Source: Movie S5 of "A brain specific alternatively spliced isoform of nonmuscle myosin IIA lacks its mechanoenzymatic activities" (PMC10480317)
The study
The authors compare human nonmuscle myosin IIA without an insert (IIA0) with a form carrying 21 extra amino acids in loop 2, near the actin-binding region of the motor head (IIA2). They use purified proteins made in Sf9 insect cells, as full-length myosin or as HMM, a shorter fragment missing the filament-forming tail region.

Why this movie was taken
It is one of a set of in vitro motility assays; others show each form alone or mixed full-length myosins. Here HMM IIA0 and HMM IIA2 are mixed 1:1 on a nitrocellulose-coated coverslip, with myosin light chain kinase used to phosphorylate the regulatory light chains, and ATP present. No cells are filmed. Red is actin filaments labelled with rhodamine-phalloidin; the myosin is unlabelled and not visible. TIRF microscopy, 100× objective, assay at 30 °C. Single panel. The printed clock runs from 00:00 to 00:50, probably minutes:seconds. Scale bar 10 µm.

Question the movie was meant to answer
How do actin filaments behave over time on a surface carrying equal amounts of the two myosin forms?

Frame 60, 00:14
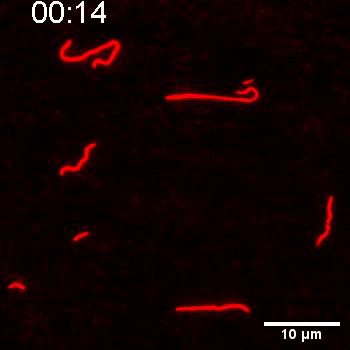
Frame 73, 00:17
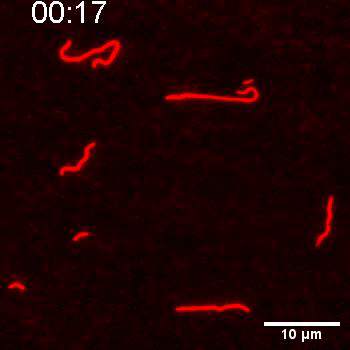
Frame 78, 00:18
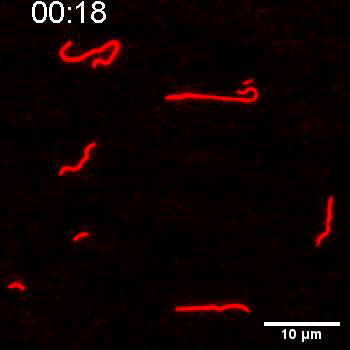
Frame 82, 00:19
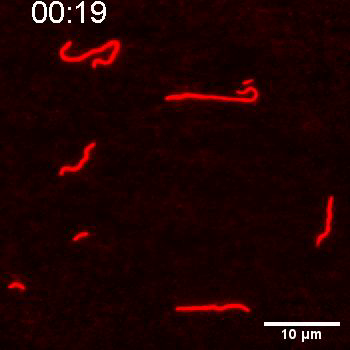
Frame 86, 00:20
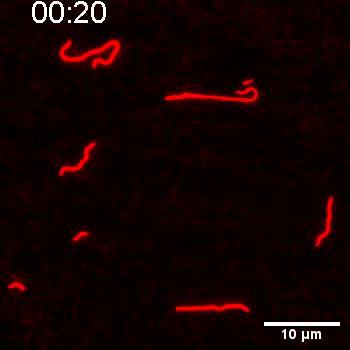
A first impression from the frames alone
A new kink stays at one surface site while the filament slides through it. Seen: the filament is almost straight there up to 00:11; a small kink is present at 00:14 and becomes clearer, staying at the same place on the coverslip while both ends shift past it. Inference: a localized strong attachment or obstacle probably fixes the path while actin passes through. That requires the site to let go and rebind, or to guide the filament sideways without gripping it axially, so it is unlike a permanently rigor-bound head. It could mark a cluster of holding heads.

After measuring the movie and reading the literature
Fixed kink in a slowly sliding actin filament
In one movie, on a surface carrying equal amounts of an active and an inactive myosin, one slowly sliding actin filament formed a tiny new bend that stayed at one place on the glass while roughly 0.3 µm of filament seems to have moved through it; why the bend formed there was not tested.

The decisive tests, following marks along the actin and seeing where the IIA2 heads sit, cannot be run on this movie: the myosin is unlabelled and the filament is evenly bright. What follows rests on shape and length.

Actin filaments here are moved by active IIA0 heads while inactive IIA2 heads hold them back. One of 8 objects acquires a new mid-filament kink. The 215 frames contain 51 distinct images; the filament is smooth there until frame 56, and the kink appears in the next image, frame 60, growing to about 0.25 µm. Its fitted position then changes by at most half a pixel, while the left end advances 2.3 and the right end retreats 3.7 pixels. Drift is excluded. The part ahead lengthens by about 0.3 µm after onset and the part behind shortens by more, so actin probably passed through the bend, which argues against a rigor clamp there. Video compression limits this: a travelling kink looked fixed in 3 of 24 re-encoded synthetic movies, a fixed one seemed to move in 9 of 24, and the left end can be misplaced by up to 2 pixels.

The likeliest account is ordinary: a filament held along its length follows its own track, and a slight mismatch between rear and front makes a buckle that becomes part of the track. Overlays of the two IIA0-only movies show fixed bends under sliding filaments, by eye. A second filament sharpens an already present weak bend at a fixed place while its upper end slides about 0.6 µm. But the cause is untested. The slack needed at onset, about 40 nm, is below noise, and the apparent rear-first order is comparable with the length that goes missing. Two other bends did move, this filament's hump and the upper filament's hook, which plain path-following does not predict, and which leaves some room for a holding site at the kink.

The IIA2-only movies are static. The source paper reports velocity and tethering only. Pinning by inactive motors and motor-driven buckling are established; the nearest paper opened is PMC12056559. What is left as new is one instance.

Verdict: the observation stands for one filament; sliding through is supported by lengths, a cluster of holding heads is not shown. Low interest.

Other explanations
1. A local holding site AT the kink (IIA2 heads or a particle) that guides the filament without gripping it along its length: about 20%. For: IIA2 tethers actin (source text); the kink stays while the hump of the same filament moves. Against: fixed bends also occur on IIA0 alone (by eye); anchors on either side would do. Decisive test (labelled IIA2) cannot be run.
2. Kink carried with the actin but frozen by video compression: about 8%. For: 3 of 24 synthetic runs, plus 1 in a check. Against: its amplitude keeps changing; a second filament shows a fixed bend in other blocks.
3. Rigor-bound head clamping actin at the kink: about 4%. Against: the nearly straight front part lengthens by about 2.3 px after onset, though compression can misplace that end by up to 2 px.
4. Drift, focus or gain change: about 3%. Against: other filaments do not shift; one end advances as the other retreats.
Percentages are judgement, not calculation.

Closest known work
Nearest opened: PMC12056559, simulations of motor-driven filaments. Same: says surface defects or inactive motors pin filaments in gliding assays, and motors buckle a filament above a threshold force (citing Bourdieu 1995, Winkelmann 1995, not opened). Differs: pinned at an end, large spirals and beating, simulated.
PMC3545444 (opened): compressive buckling and breakage of single actin filaments by myosin filaments. Differs: synthetic myofilaments on a membrane, not gliding on HMM.
PMC6494787 (opened): 'dead' heads act as obstacles to sliding; blocking actin used against them. Differs: contaminating heads; no kink shape in passages read.
PMC5524339 (opened): non-motile mutant myosin mixed with HMM, intermittent sliding. Differs: velocity only.
PMC9719553 and PMC8866476 (search listing only): microtubule bending after tip pinning; path persistence of gliding microtubules.
LEFT AS NEW: only the instance, one small persistent mid-filament kink on an IIA0/IIA2 HMM mixture. The search covered openly licensed papers by title and abstract only.

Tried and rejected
Not possible: speckle tracking (no marks); locating IIA2 (unlabelled). Not run: kink measurement in the other movies and quantitative bend fixity in S1/S2 (call budget). Failed or replaced: column-wise arc length (totals jump to 90-165 px at the hooked tail), replaced by ridge tracing; first codec simulation gave no output, rewritten. Tested and inconclusive: rear moving before the kink appears (below noise). Rejected: stage drift; 'all bends stay fixed' (hump and hook move); 'a second new kink' at the right edge (a weak bend was there at frame 1).

